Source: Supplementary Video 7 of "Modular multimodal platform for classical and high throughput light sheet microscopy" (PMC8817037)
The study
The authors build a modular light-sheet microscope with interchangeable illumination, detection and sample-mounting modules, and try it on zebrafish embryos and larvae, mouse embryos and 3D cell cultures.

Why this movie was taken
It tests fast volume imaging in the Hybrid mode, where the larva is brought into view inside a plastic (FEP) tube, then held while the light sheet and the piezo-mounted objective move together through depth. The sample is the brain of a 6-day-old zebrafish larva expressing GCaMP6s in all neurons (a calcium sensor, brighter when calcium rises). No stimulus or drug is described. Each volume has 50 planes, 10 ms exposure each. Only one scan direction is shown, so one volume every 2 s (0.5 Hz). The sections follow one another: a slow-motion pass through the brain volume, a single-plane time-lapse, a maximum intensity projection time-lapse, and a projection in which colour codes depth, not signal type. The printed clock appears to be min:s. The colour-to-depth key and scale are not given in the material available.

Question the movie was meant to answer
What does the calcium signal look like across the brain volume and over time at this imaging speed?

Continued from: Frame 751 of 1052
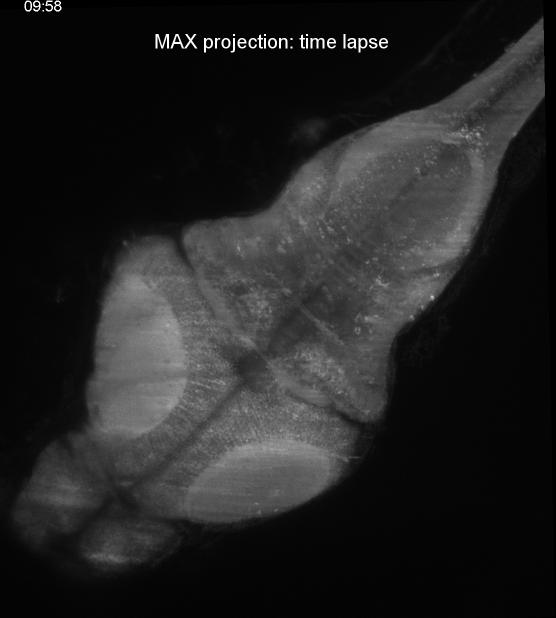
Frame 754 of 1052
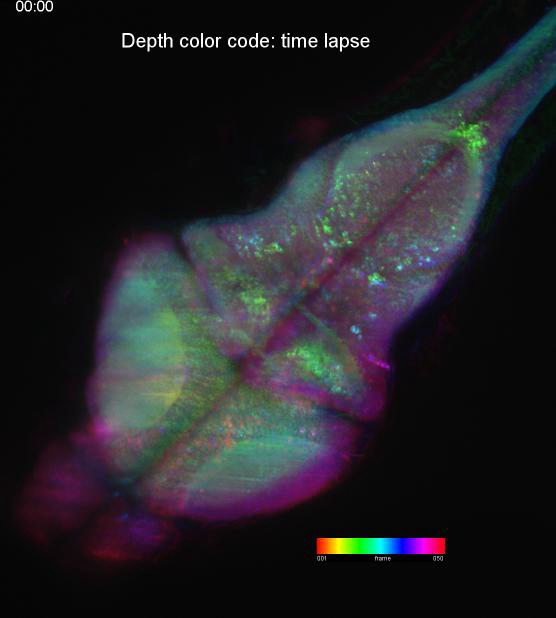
The brain has not switched on suddenly: the recording restarts at 00:00, so the early high-calcium state returns, now with depth marked for each signal. Planes run from 1 to 50, with 1 dorsal, since the forebrain codes to late planes, as in the sweep.

Bright groups at the ventricle's rear and in both cerebellar halves lie at fairly dorsal levels, about planes 15–20, as expected for dorsal hindbrain somata. Many bright cells in the farther hindbrain code deeper than those on the nearer side, as the tilt predicts, so unequal depth need not mean different cell types.

Several of the brightest early signals are deep. The paired neuropil at the front of the tectum lies near planes 45–47, which fits pretectum or thalamus beneath the tectum. A short row at the farther cerebellum–hindbrain margin lies near plane 40, which fits a lateral cranial ganglion or nerve, though its identity is a guess. Somata beside the midline within the farther tectum carry an end-of-scale code and match the bright deep midbrain cells of the sweep, so the sweep was probably taken in this same early state. Late-plane signal also fills the midline and rims the farther tectum, where dorsal tissue is thin or absent.

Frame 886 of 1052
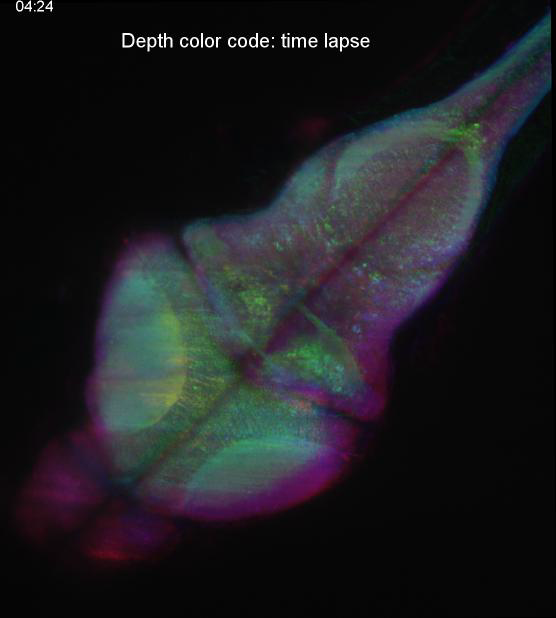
The brain leaves its early high-calcium state again, and the depth code shows that this fall spans several levels. Deep somata beside the midline in the farther tectum, bright in the opening sweep, are almost gone within 4–12 s, and the paired deep neuropil at the front of the tectum fades over tens of seconds. Hindbrain somata at dorsal and intermediate depths drop about 5–10% at once and then more slowly. So fast an early loss suggests less firing after an initial response, perhaps to light onset; the later smooth fade could be bleaching, falling activity or slight drift.

Small groups at the margins go on firing. The row at the farther hindbrain margin, near planes 35–40, flashes repeatedly, for example at 01:24 and 02:56, and its mirror-image spot on the nearer margin, near plane 29, follows a similar schedule; the depth difference is in the direction the tilt predicts. The deep row beside the farther cerebellum is gone within 8 s, but deep spots and fine branches return there at about 01:04–01:48 and 03:40–04:00, which favours a cranial nerve or ganglion neurites, unproven. One deep soma at the rear edge of the farther tectum rises from about 00:56, peaks near 01:30 and fades by 02:30. The dorsal group at the ventricle's rear keeps bursting, most strongly near 02:12. Tectal neuropil changes little after its early dip.

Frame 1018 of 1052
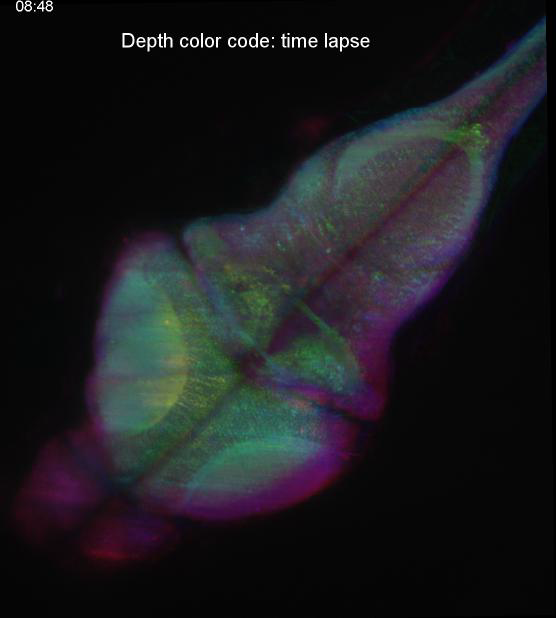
The neurons at the ventricle's rear keep firing in bursts while scattered hindbrain somata lose calcium signal. The rear group peaks at about 04:36, 05:16, 05:40, 06:36, 07:16, 08:08 and 08:40, and adjoining neuropil glows with the larger bursts. Its depth code stays the same through these reversals, near plane 16, so the cells are changing calcium rather than moving through the volume. The deep row at the farther hindbrain margin also flashes again and again, as at 04:32 and 05:36, and deep spots beside the farther cerebellum light up at 06:36 and 07:20.

Somata on both sides of the hindbrain fade smoothly, including a cluster in the farther half that is bright at 04:24 and faint by 08:48. The image border shifts relative to the brain, suggesting lateral drift that was realigned. Vertical drift was small: by now the farther and caudal hindbrain had moved about two planes of 50 and the nearer tectum almost none, and many fading somata lie well inside the imaged depth, so loss out of range explains them poorly. The fade differs by region, being strong in hindbrain and cerebellum, weak in tectal neuropil and absent in forebrain. Falling activity, uneven bleaching, or both could produce that, and no calcium-insensitive reference is shown to choose. The farther cerebellar cluster fades as much as the hindbrain somata.

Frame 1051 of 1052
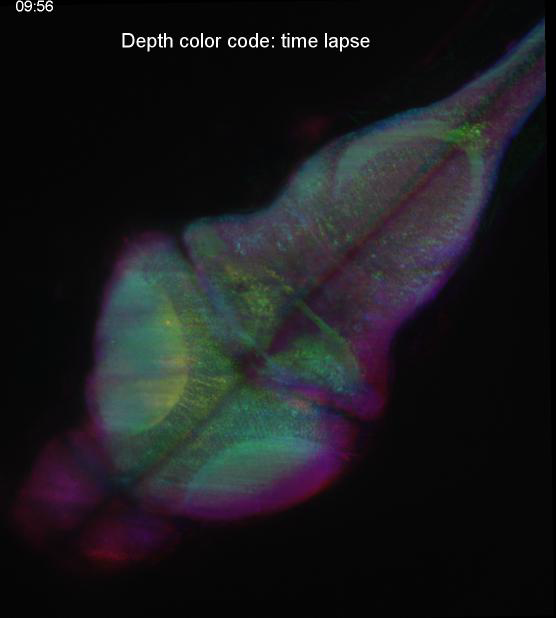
The hindbrain ends the recording still firing in small groups while most of the tectum and cerebellum holds steady. At the fourth ventricle's rear, the group stays near baseline until it bursts at 09:20, about a fifth above baseline, then falls within seconds and rises weakly at 09:36. Adjoining neuropil brightens slightly with both, so cells and neurites probably share repeated calcium entry, though their connections are unknown.

The margin neurons also remain active: a spot on the nearer side shows at 09:08 and the deep row on the farther side is alight around 09:12–09:24, the two sides again firing close together. A more caudal spot at the farther margin appears at 09:36 and is largely gone by 09:44, matching the earlier projection. By 09:52–09:56 a few somata stand out in the nearer anterior hindbrain. Their depth code is deeper than the rear group's, which could explain why the single plane missed them.

A patch of nearer tectal neuropil flashes at 08:52, one more brief local event there. Such renewed brightening cannot be bleaching, so these neurons remain responsive after the early decline; what drives them, and whether the larva tried to move, remains unknown.

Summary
In this 6-day-old zebrafish brain, firing neurons admit calcium, which GCaMP6s reports. The opening sweep (frames 1–148) is one volume shown three times, so it reveals anatomy at a single early moment: tectal neuropil beside rows of somata, cell-rich cerebellum, and hindbrain with medial somata and lateral neuropil.

The time-lapses are three views of one recording of about ten minutes. Calcium starts high in scattered hindbrain somata, in deep midbrain somata and in paired neuropil at the front of the tectum, probably pretectal or thalamic. The midbrain somata fade within seconds and the neuropil within a minute. Small groups then fire repeatedly. Neurons at the rear of the fourth ventricle burst throughout, often every 30–45 s, the largest near 07:17. A group behind the nearer cerebellum flares near 00:55, 01:30, 01:47 and 03:42, then falls quiet. Spots at mirrored positions on the two hindbrain margins flash about a dozen times each, usually within 12 s of each other. Tectal neuropil is mostly steady but shows brief local flashes. Slow dimming is strongest in hindbrain and cerebellum; falling activity, bleaching and a drift of up to about two planes all remain possible.

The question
Partly answered. Across the volume, resting signal is widespread and outlines neuropil, somata and fibre tracts, while bright cells concentrate in hindbrain and cerebellum (sweep, frames 1–148; projections, frames 454 and 754). Over time, visible change is local: small hindbrain groups rise and fall over seconds to tens of seconds against a steadier brain. The single plane (frames 151–451) shows the anterior and rear groups, the projection (454–751) adds the deep and marginal cells that plane misses, and the depth code (754–1051) places them: rear group near plane 16, margins near 29 and 36, paired front neuropil near 45. One volume every 2 s captures such bursts but not single spikes or firing order within them. Without behaviour, a stimulus or a calcium-insensitive reference, the movie cannot establish causes.

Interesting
1. Spots on the two hindbrain margins, mirrored across the midline, fire on nearly the same schedule for ten minutes, independently of the rear group. They could be paired cranial sensory ganglia or lateral hindbrain neurons with common input. I am confident of the recurrence, fairly confident of the coupling, and unsure of identity. Use ganglion-specific labels, record gill, jaw, heart and tail movements, and add a calcium-insensitive reference.

2. Neurons at the fourth ventricle's rear burst repeatedly with nearby neuropil. They may form a caudal hindbrain circuit, perhaps motor or visceral. The recurrence is clear; identity and any rhythm are not. Record tail movements, register to a brain atlas, then ablate the group.

3. Deep midbrain somata and paired neuropil at the front of the tectum dim within seconds to a minute, far more than neighbouring tectal neuropil. They may adapt after light-sheet onset, since 488 nm excitation is visible to larvae (PMC3620503). The fall is clear; the cause is a moderate-confidence guess. Record before and after onset, repeat after dark intervals, and compare blind larvae or two-photon excitation.

